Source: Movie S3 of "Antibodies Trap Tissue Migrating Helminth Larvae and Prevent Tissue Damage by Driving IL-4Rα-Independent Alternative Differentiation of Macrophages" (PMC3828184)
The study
The authors infect mice with the natural intestinal roundworm Heligmosomoides polygyrus bakeri, clear the worms with a drug, infect again (challenge infection), and test how antibodies and macrophages act on the larvae in tissue and in culture.

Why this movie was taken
Most culture tests used infective L3 larvae; this one uses the tissue-dwelling L4 stage, recovered from the small intestine of challenge-infected mice. Larvae were kept for 24 h with mouse bone marrow-derived macrophages, with or without immune serum (serum from challenge-infected mice), then put on a slide under a cover slip and filmed at once. Bright-field, 10× objective, no fluorescent marker. The label "2° IS" most likely means serum from challenge-infected mice; the first frame has no label and is probably the condition without serum, but this is not certain. The clips appear to be joined one after another. The methods give 20 frames, 3 s apart (60 s), per series; playback timing in this edited file is not stated. No clock or scale bar is visible in the frames supplied.

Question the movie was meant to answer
How do L4 larvae move, and where are the macrophages relative to them, with and without immune serum?

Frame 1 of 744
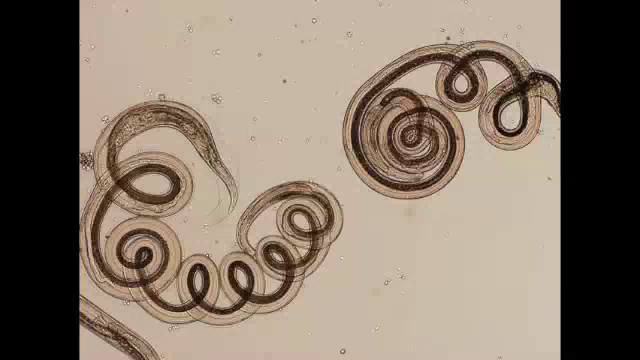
These fourth-stage *Heligmosomoides* larvae are tightly coiled, and few macrophages are attached to them. Each worm is a pressurised tube: a tough collagen cuticle over longitudinal muscle, with fluid around the gut. Muscle shortening on one side, resisted by that pressure, bends the body, and alternating contractions drive movement. The dark cord following every loop is the intestine, probably dark from its contents and gut-cell granules, and the paler margin is body wall and body cavity. In this species a helical posture is normal and in adults helps the worm hold on to villi, so these coils alone do not indicate damage.

The small, bright, rounded bodies scattered in the medium are probably macrophages, mostly single, with a few clumps, including one beside the left-hand worm. Most lie free and the cuticles look largely bare, as expected if this is the serum-free condition, which is not certain.

The experiment asks whether antibodies in immune serum change this relationship. Antibody on the worm surface could engage macrophage Fc receptors, and complement might contribute, letting cells adhere and perhaps hinder a parasite far too large to engulf. The smooth outlines and intact guts suggest sound bodies, but one frame cannot show whether the larvae are moving.

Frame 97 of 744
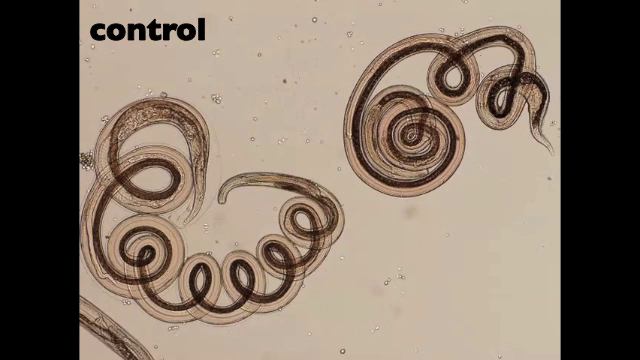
These control larvae are alive and their muscles are working: the free ends bend, extend and bend back while most of the tight coils hold their place. The right-hand worm draws its tapered tail inward, tightens the adjacent loop, reaches out again, then turns the tip back. The left-hand worm does the same with its pointed tail, out, in, out and in again. Its blunt opposite end, where a pale pharynx meets the dark gut, is the head; it reaches into the medium and recoils repeatedly, three times in all, or about every 12–18 s if the images are 3 s apart. Such reversals fit alternating contraction of opposing longitudinal muscles, rather than passive drift, and the gut cord bends with the body wall without visible rupture.

A faint, thin membrane lies around the left-hand worm's tail, possibly loosened cuticle or secreted material.

The label supports the earlier guess that this clip lacks immune serum, though "control" could also mean non-immune serum. Most presumed macrophages stay where they lay as the worms move past, and none visibly coats a moving end. Without firm attachment, they probably offer little resistance to bending.

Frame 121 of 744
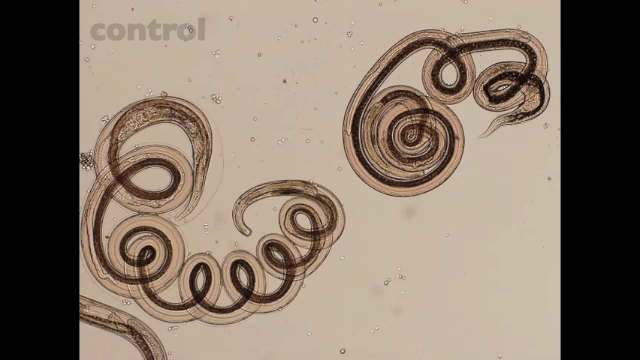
The larvae keep bending at their free ends while their main coils hold, so muscle shortening is local rather than a wave passing along the whole body. The right-hand worm pulls its tapered end, perhaps the tail, from pointing outward to tucked under the neighbouring loop, and that loop flattens and turns as the end swings past. Opposite sides of the wall are probably shortening in adjacent stretches, with the pressurised body passing the force along. The left-hand worm curls its extended end into a hook, then eases it slightly open, and the worm at the field's edge bends more strongly.

The gut cord folds with the body wall without visible leakage, as expected if cuticle and muscle are intact. Most presumed macrophages and small clumps stay put, which argues against a fluid current moving the worms. After 24 h together, no coat of cells is visible on the moving ends, so nothing here suggests macrophages are restraining these control larvae.

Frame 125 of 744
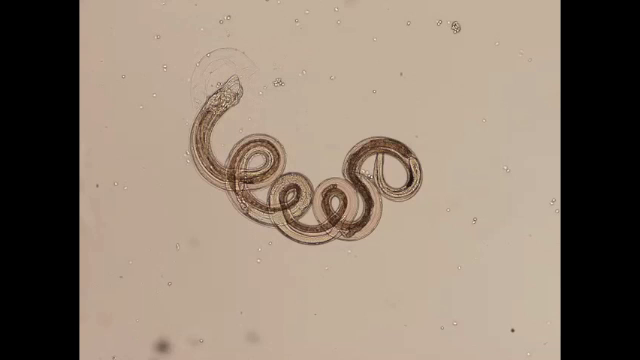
This is now a different larva in a new clip, so its looser coils and paler gut are not a change in the earlier worms, which had held their posture up to the switch. No condition label shows yet, so it could be another control or the start of a serum-treated series.

The body wall is smooth and the gut cord continuous, suggesting a sound worm, but it has not visibly moved yet. The slim, curled end is probably the head, where a pale stretch, likely the muscular pharynx, meets the dark intestine. The opposite end is blunt and filled with granular tissue, perhaps a male tail forming its copulatory bursa. The faint arcs beside it could be loosened cuticle, secreted material or a trace left by earlier sweeping.

Most presumed macrophages lie free, with a few bright cells near the head loop. No coat surrounds the worm, so firm adhesion is not evident here.

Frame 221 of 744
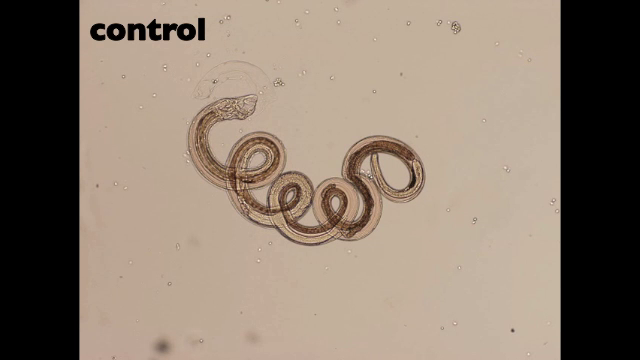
This second larva is also a control, and its muscles work: the blunt tail partly straightens, holds almost still, then bends sharply inward, fastest at the start of the turn. Longitudinal muscle on the outer side of the curve probably shortens first, then muscle on the inner side takes over while the opposite side relaxes. The middle coils barely move, and the slim head loop opens only slightly, so control is again regional.

The tail end shows fine, ray-like lines, so it is probably a male's copulatory bursa. The faint arc swings with it, which makes a trace left by sweeping unlikely. It behaves like a thin, flexible membrane attached to the worm. Loosened L4 cuticle at the final moult is a good guess, but secreted material cannot be excluded.

A pair of presumed macrophages beside the tail travels out and back with it, so these cells are probably stuck to, or trapped in, the membrane. Other single cells and a clump stay exactly where they lay as the membrane passes, so they are not attached to the worm. None of these cells visibly holds it back.

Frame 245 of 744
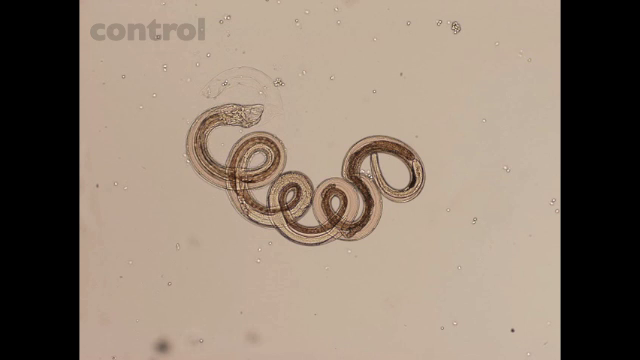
The larva finishes its inward bend at the blunt tail and then holds the new posture. The tail tip moves a little further toward the neighbouring coil in the first half of the interval, then almost stops, while the middle coils stay fixed. Muscle on the inner side of this curve probably shortens a little more and then keeps steady tone, balanced by internal pressure and the stiff cuticle. The head is not idle: its slim tip swings across the head loop early on and then eases back, a small movement independent of the tail. The tail's pause therefore says nothing about loss of vigour, and this worm also held its tail still before the last turn.

The thin membrane shifts and stops with the tail, further support for its being attached. The cell pair within its arc keeps travelling with it, whereas the clump just outside stays put. That is not a coat on the living body wall, and it does not visibly restrain this control larva.

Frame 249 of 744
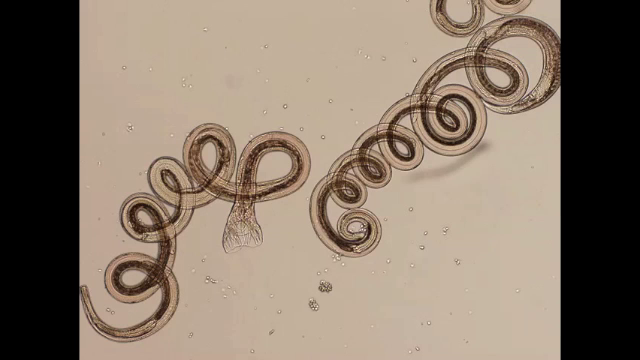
The movie has cut to new worms, so the different postures are not movement; the previous control larva held its pose up to the switch. No condition label shows yet, and these worms have not visibly moved.

The left-hand worm is clearly male. Its tail flares into a copulatory bursa, a thin fan of cuticle stiffened by finger-like rays, which a male uses to clasp the female. This supports my guess that the earlier blunt tail was a developing bursa. In related nematodes, the bursa forms inside the L4 cuticle and opens after the final moult, so this male has probably just become adult, or nearly so. Its opposite, slender end is probably the head, with a pale pharynx leading into the dark gut.

The right-hand coils are tighter and the gut cord is intact. Most presumed macrophages, including two clumps, lie free; a few sit at the lowest curl, but contact alone does not show adhesion.

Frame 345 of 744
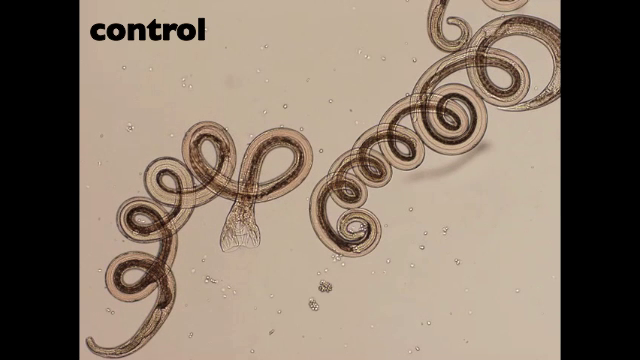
These worms are also controls, and the male's head is its most active part. It sweeps outward, returns, swings down until nearly straight and then hooks back, while the coils behind it shift only slightly. Longitudinal muscles on opposite sides of the head region are probably taking turns to shorten, with the coiled body as an anchor. In the gut, such head movements may help a worm explore and feed among the villi, but that is a guess here.

The loop before the bursa widens and narrows gently, yet the bursa keeps its fan shape, moving passively with the tail. Beyond the right-hand coils, another worm's end repeatedly opens and curls, and the large loop at the field's edge also shifts.

The right-hand worm's tight coils scarcely move, so the presumed macrophages at its lowest curl still give no test of adhesion. Most others stay put, and none visibly coats the sweeping head.

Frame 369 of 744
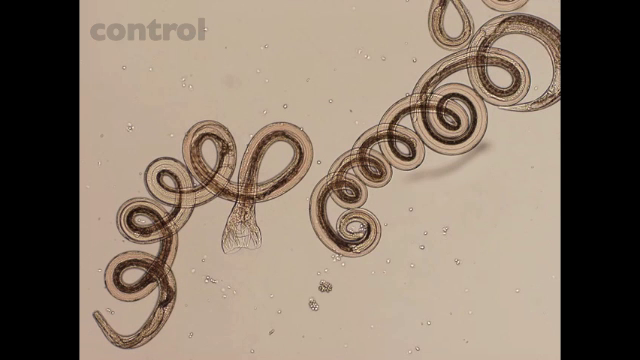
The male's head keeps bending as the rest of its body stays anchored. It draws in from its outward reach and hooks up tightly, then the tip uncurls and points outward again. The last stretch straightens while the bend behind it remains, so the muscles probably control short lengths of the head region separately. The loop before the bursa rises slightly and carries the fan with it.

In the next coil, the dark gut cord shifts and bunches on one side while the body outline hardly changes. The gut lies in fluid inside the muscle wall, so local muscle squeeze or moving gut contents could do this, though slight rolling of the coil is also possible.

The neighbouring worm's free end goes from an open hook to a closed teardrop loop. The right-hand coils stay still. A pair of presumed macrophages near the male's head keeps its place as the tip swings close, so again no cells visibly hold this end.

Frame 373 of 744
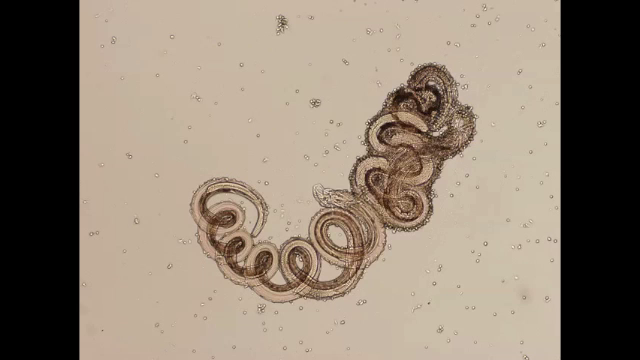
Macrophages now appear bound to the worms themselves. This is a new clip with different worms, so the coat formed during the 24 h culture and not over this interval; the last control worms held their pose up to the switch. No label shows yet, but immune serum is the likely condition.

Small rounded cells, presumably macrophages, stud the outer body wall of the looser-coiled worm, even along its slender end. They cover the neighbouring tangled worm much more densely, including a fan-like end that may be a bursa. If serum is present, antibody on the cuticle probably engages Fc receptors, perhaps with complement, so cells that cannot engulf the worm grip its surface instead. Many cells remain free, so binding is incomplete.

The looser worm keeps a continuous gut cord and smooth coils, so adhesion has not obviously broken its body. The other's irregular folds could reflect restraint, damage or simply posture; neither worm has visibly moved yet.

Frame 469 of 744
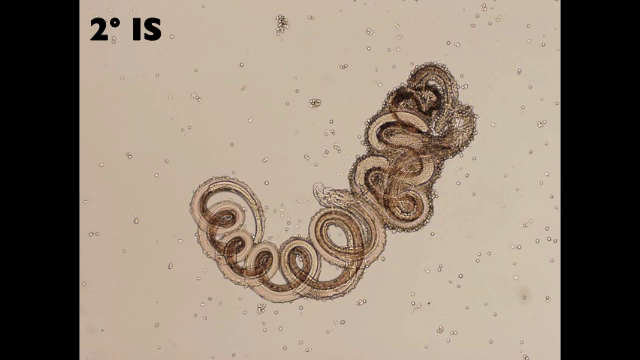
Immune serum is now confirmed by the label, and both macrophage-studded larvae are alive, though they move little. The looser worm's slender end swings in toward its own coils, springs part-way back, then eases inward again, while the coils behind it hold still. Its longitudinal muscles and internal pressure therefore still work, and the attached cells ride along without visibly coming off. That is a stronger sign of adhesion than contact alone.

The heavily coated worm moves too, but only at one end. Its slender end, beside the rayed bursa, pushes into the small gap there, draws back, returns, withdraws further and finally pushes in again. These reversals need working muscle, and the dense layer of cells travels with the end. Its folds and bursa otherwise hold still.

Many unattached cells drift together at a similar pace, so a slow current under the cover slip probably carries them, whereas the coat stays on the worms.

Antibody-dependent binding could stiffen or tether the folds, or macrophage products could weaken the muscle. However, control coils also stayed still, so these two worms suggest smaller movements but do not establish their cause.

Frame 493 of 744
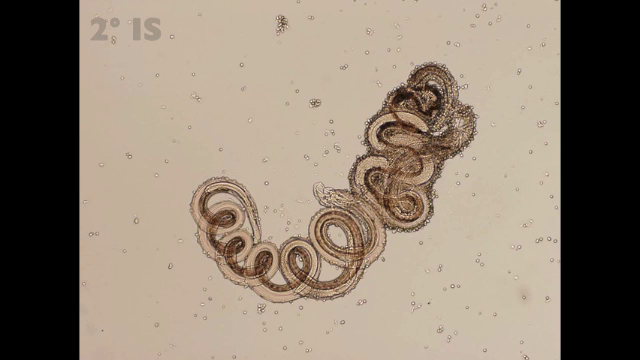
The looser-coiled larva keeps using its muscles while coated: its slender end eases a little further in toward its own coils, most clearly late in the interval, narrowing the gap inside the end loop. Longitudinal muscle on the inner side is probably shortening slightly. The rest of its coils hold still, and the macrophages studding the moving end ride in with it, with no visible detachment. Adhesion therefore withstands this gentle bending, and this coat does not fully immobilise the end.

The heavily coated neighbour pulls its slender end back out of the gap beside the bursa at the start of the interval, then rests with its folds unchanged. Even the densest coat here still permits a small muscle-driven movement.

Among the unattached cells, a few slide slowly past others that stay fixed. Probably the movers float in a weak current while the rest have settled on the glass. Their shared direction argues against crawling toward the worms, so no new recruitment is visible here; the coat formed earlier, in culture.

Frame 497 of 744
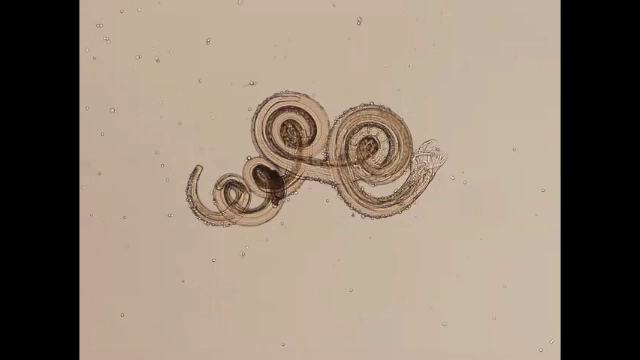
Macrophages are bound to this worm too, so adhesion is not limited to the previous pair. The movie has cut to a new clip: the earlier immune-serum worms held their pose up to the switch, and this one has not visibly moved. No label shows yet, but the coat suggests immune serum again.

This is a male, with a frilled, rayed bursa at its tail. The looser-coiled worm before it had a similar pale, frilled end, so it was probably male as well. Presumed macrophages stud the outer body wall from near the head to the tail, mostly as a thin layer, while the bursa carries few. Its newly formed cuticle may hold less antibody, but that is a guess.

Few cells lie free, perhaps because many have bound or simply because this field held fewer. The body outline is smooth, so binding has not obviously broken the wall. The dark mass at one small coil could be packed gut or material stuck outside.

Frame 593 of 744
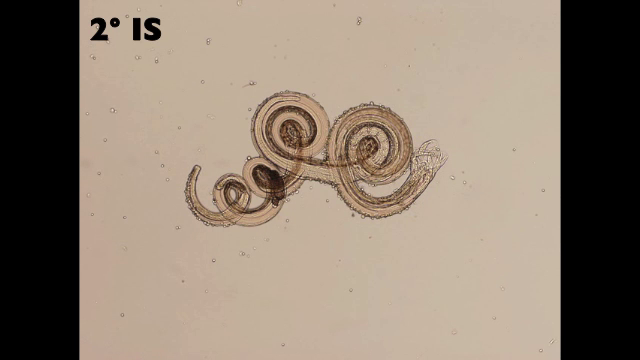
This immune-serum male, now confirmed by the label, moves very little beneath its macrophage coat. Its slender head slides outward slowly over the first half of the interval, by only about a quarter of its width, then wavers slightly and holds. Inside the tail, the gut and soft tissue behind the bursa shift and later move back while the outline stays put, fitting weak local muscle squeeze. The coils and bursa do not bend. Such slow, partly reversing movement makes a living worm likely. The contrast with the control male remains strong, since that worm's head swept widely.

The presumed macrophages on the body wall keep their places, and none visibly arrives or leaves. With so little bending, this tests their grip less than the earlier coated heads did. A few free cells creep along slowly while others stay fixed, again fitting weak fluid drift.

Weak muscle is probably part of the explanation, because so thin and patchy a layer seems unlikely to splint a pressurised worm by itself. Macrophage products, serum effects, the worm's prior condition or simple rest could each account for it. The smooth outline shows no sign of rupture.

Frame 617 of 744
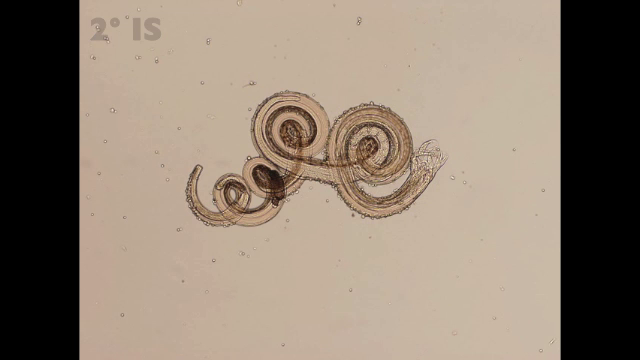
The coated male moves once more before what is probably the end of its clip, which shows that some muscle still works. Its head, which had slid slowly outward, slips back almost to its starting position, and the tissue inside the tail shifts again, while the coils and bursa hold their shape. A rebound confined to these parts fits weak muscle activity better than drift of the whole worm. The movement is still tiny, about a quarter of a head-width, over a series of about a minute in which the control male repeatedly swept and hooked its head. This quiet fits weakened or inhibited muscle or a resting worm; paralysis is not complete and death is unlikely. It does not show whether the cells or the serum caused it.

The tight coils do not prove active contraction, since the cuticle may passively hold this species' helical form. Presumed macrophages keep their places along the body wall, and the outline remains smooth, so any harm has not visibly broken it. A few free cells shift very slightly, but none joins the coat, consistent with binding having been completed earlier, in culture.

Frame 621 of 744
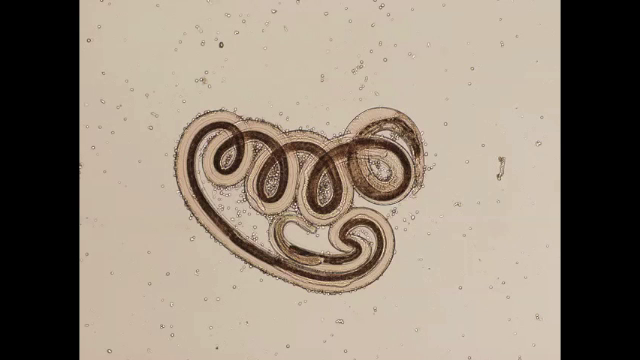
Macrophages coat this worm as well, and more heavily than the male just before it, which made only tiny movements. This is a new larva in a new clip, so the thicker coat is not fresh recruitment. No label shows yet, but the coat suggests immune serum again.

Presumed macrophages line most of the outer body wall and pack the small openings inside the coils. Antibody-mediated grip probably explains the cells along the wall, but those in the coils could be partly trapped, since tight loops shelter them from fluid flow. Coverage is uneven: part of the loop nearest the probable tail looks nearly bare, while cells cluster around that end.

The slender, hooked end is probably the head, where a pale, club-shaped pharynx appears to meet the dark gut. The gut cord is otherwise continuous and the wall smooth, so the coat has not obviously breached the body. The worm has not visibly moved yet.

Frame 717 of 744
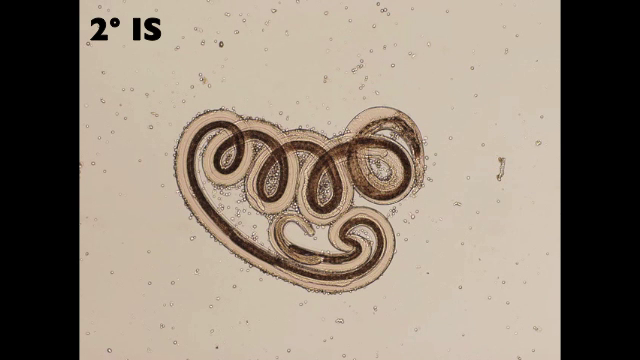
This immune-serum larva, now confirmed by the label, is alive beneath its coat, but only its head tip moves clearly. The slender tip bends toward the loop below almost at once, eases back out, then bends and recovers again before starting another bend, each time by roughly its own width or less. These repeated reversals fit small contractions of opposing longitudinal muscles better than drift, and support calling this end the head. The rest of the head loop, the coils and the probable tail stay still, so the movement is far smaller than the control male's sweeping and hooking.

A few presumed macrophages on the head ride with it through these bends, evidence that they are attached. One cell just beyond the tip follows it too, perhaps held by a thin strand or pushed along in the fluid. Macrophages along the body wall and inside the coils keep their places, but because those surfaces barely move, adhesion there cannot be told from trapping within the coils.

The previous male had a thinner coat yet moved even less, so coat thickness alone does not predict stillness. The tip carries fewer cells than the body, so local tethering could spare it, but weak muscle in the body is equally possible.

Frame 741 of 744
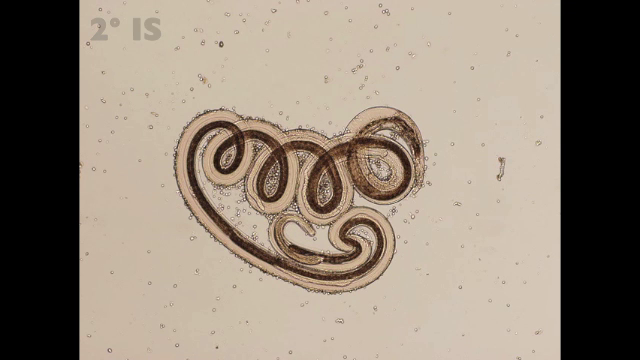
This coated larva is still bending its head near the end of its clip: the tip curls sharply toward the loop below by about half its width, springs back by the next image, and then rests while the coils and probable tail keep their shape. Longitudinal muscles on the two sides of the head are probably shortening in turn. The cells beside the tip travel down and back with it, so their grip survives a quick bend. Macrophages along the body wall and inside the coils keep their places, with no new recruitment.

Across the movie, control larvae bent their ends widely and carried almost no cells, whereas the immune-serum larvae were studded with macrophages and moved weakly, though none was fully motionless. This fits serum antibody, perhaps with complement, helping macrophages hold the tissue-stage parasite and impairing its muscle without visibly breaking its wall. With few worms, and no clip identified as serum without macrophages, the movie cannot separate tethering, macrophage products and direct serum effects.

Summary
A coiled larva moves when longitudinal muscles bend a pressurised body inside a tough cuticle. Six clips are joined, each holding about 20 different images, so each is probably one full series of about a minute. In the three control clips (frames 1–372), most coils held their posture while free ends bent and reversed: tapered tails swung and one head reached out three times (1–124), a blunt tail turned inward (125–248), and a male's head swept and hooked (249–372). Presumed macrophages mostly lay free.

In the three immune-serum clips (373–744), cells already studded the worms when each clip began, so binding occurred earlier, probably during culture. Antibody on the cuticle probably engaged macrophage Fc receptors, perhaps with complement. Every coated worm still moved a little: one slender end bent gently while its heavily coated neighbour pushed an end in and out of a small gap (373–496), a thinly coated male's head slid slightly out and back (497–620), and another worm repeatedly bent its head tip (621–744). No body wall visibly ruptured.

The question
The movie answers the question partly. Macrophage position is clear: in controls most cells lie free and none coats the body wall of a moving end (frames 1, 221, 345), although one pair travelled with a loose membrane. With immune serum they line the body wall of every worm shown (373, 593, 741). Attachment is best supported where cells rode on bending ends (373–493, 621–741).

Movement also differs: controls bend their ends widely (1–121, 125–245, 249–369), while serum-treated worms move weakly (469, 593–617, 717–741). The difference is one of degree, and the quietest control clip overall (125–245) changed only about as much as the liveliest serum clip, where drifting cells add to the count. Few worms, short clips, still coils in controls and no serum-only clip mean the cause of reduced movement remains unresolved. "Control" could also mean non-immune serum.

The companion movies, on other larvae, help with cause. In Movie S2, Fc-receptor-deficient macrophages still coated larvae that kept moving, but larvae stayed nearly bare when the serum also lacked complement C3, so both routes seem to help cells attach. In Movie S4, some larvae coated by arginase-1-deficient macrophages bent freely while those coated by control macrophages barely changed posture, so attachment alone need not immobilise. In mice the picture is less simple: vaccine immunity survived loss of FcRγ and C3 (PMC4376884), and a later study found arginase-1 dispensable for larval trapping (PMC10109486).

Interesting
First, some worms seem to be at or past the final moult: males carry rayed bursae (249, 593), and thin membranes lie around a pointed control tail (1–121) and moved with one blunt tail (221). Moulting might shed bound antibody and cells. The bursae are convincing, but the membranes' identity is only a guess. Stage the worms, label their old cuticle and follow antibody and cells through moulting.

Second, the coat is patchy: one bursa and one tail loop carry few cells (593, 741), although the bursa of the heavily coated worm in 373 is densely covered. Antigen may differ by region, or movement and shelter may decide where cells stay. The patchiness is clear, its cause unknown. Stain bound IgG and C3 on worms without cells.

Third, coat thickness does not predict stillness: the thinly coated male moved least, while two more heavily coated worms repeatedly bent an end. Soluble factors or prior health may matter. I am moderately sure, from very few worms. Compare serum alone, conditioned medium, arginase-deficient macrophages and recovery after cell removal, all on L4 worms.

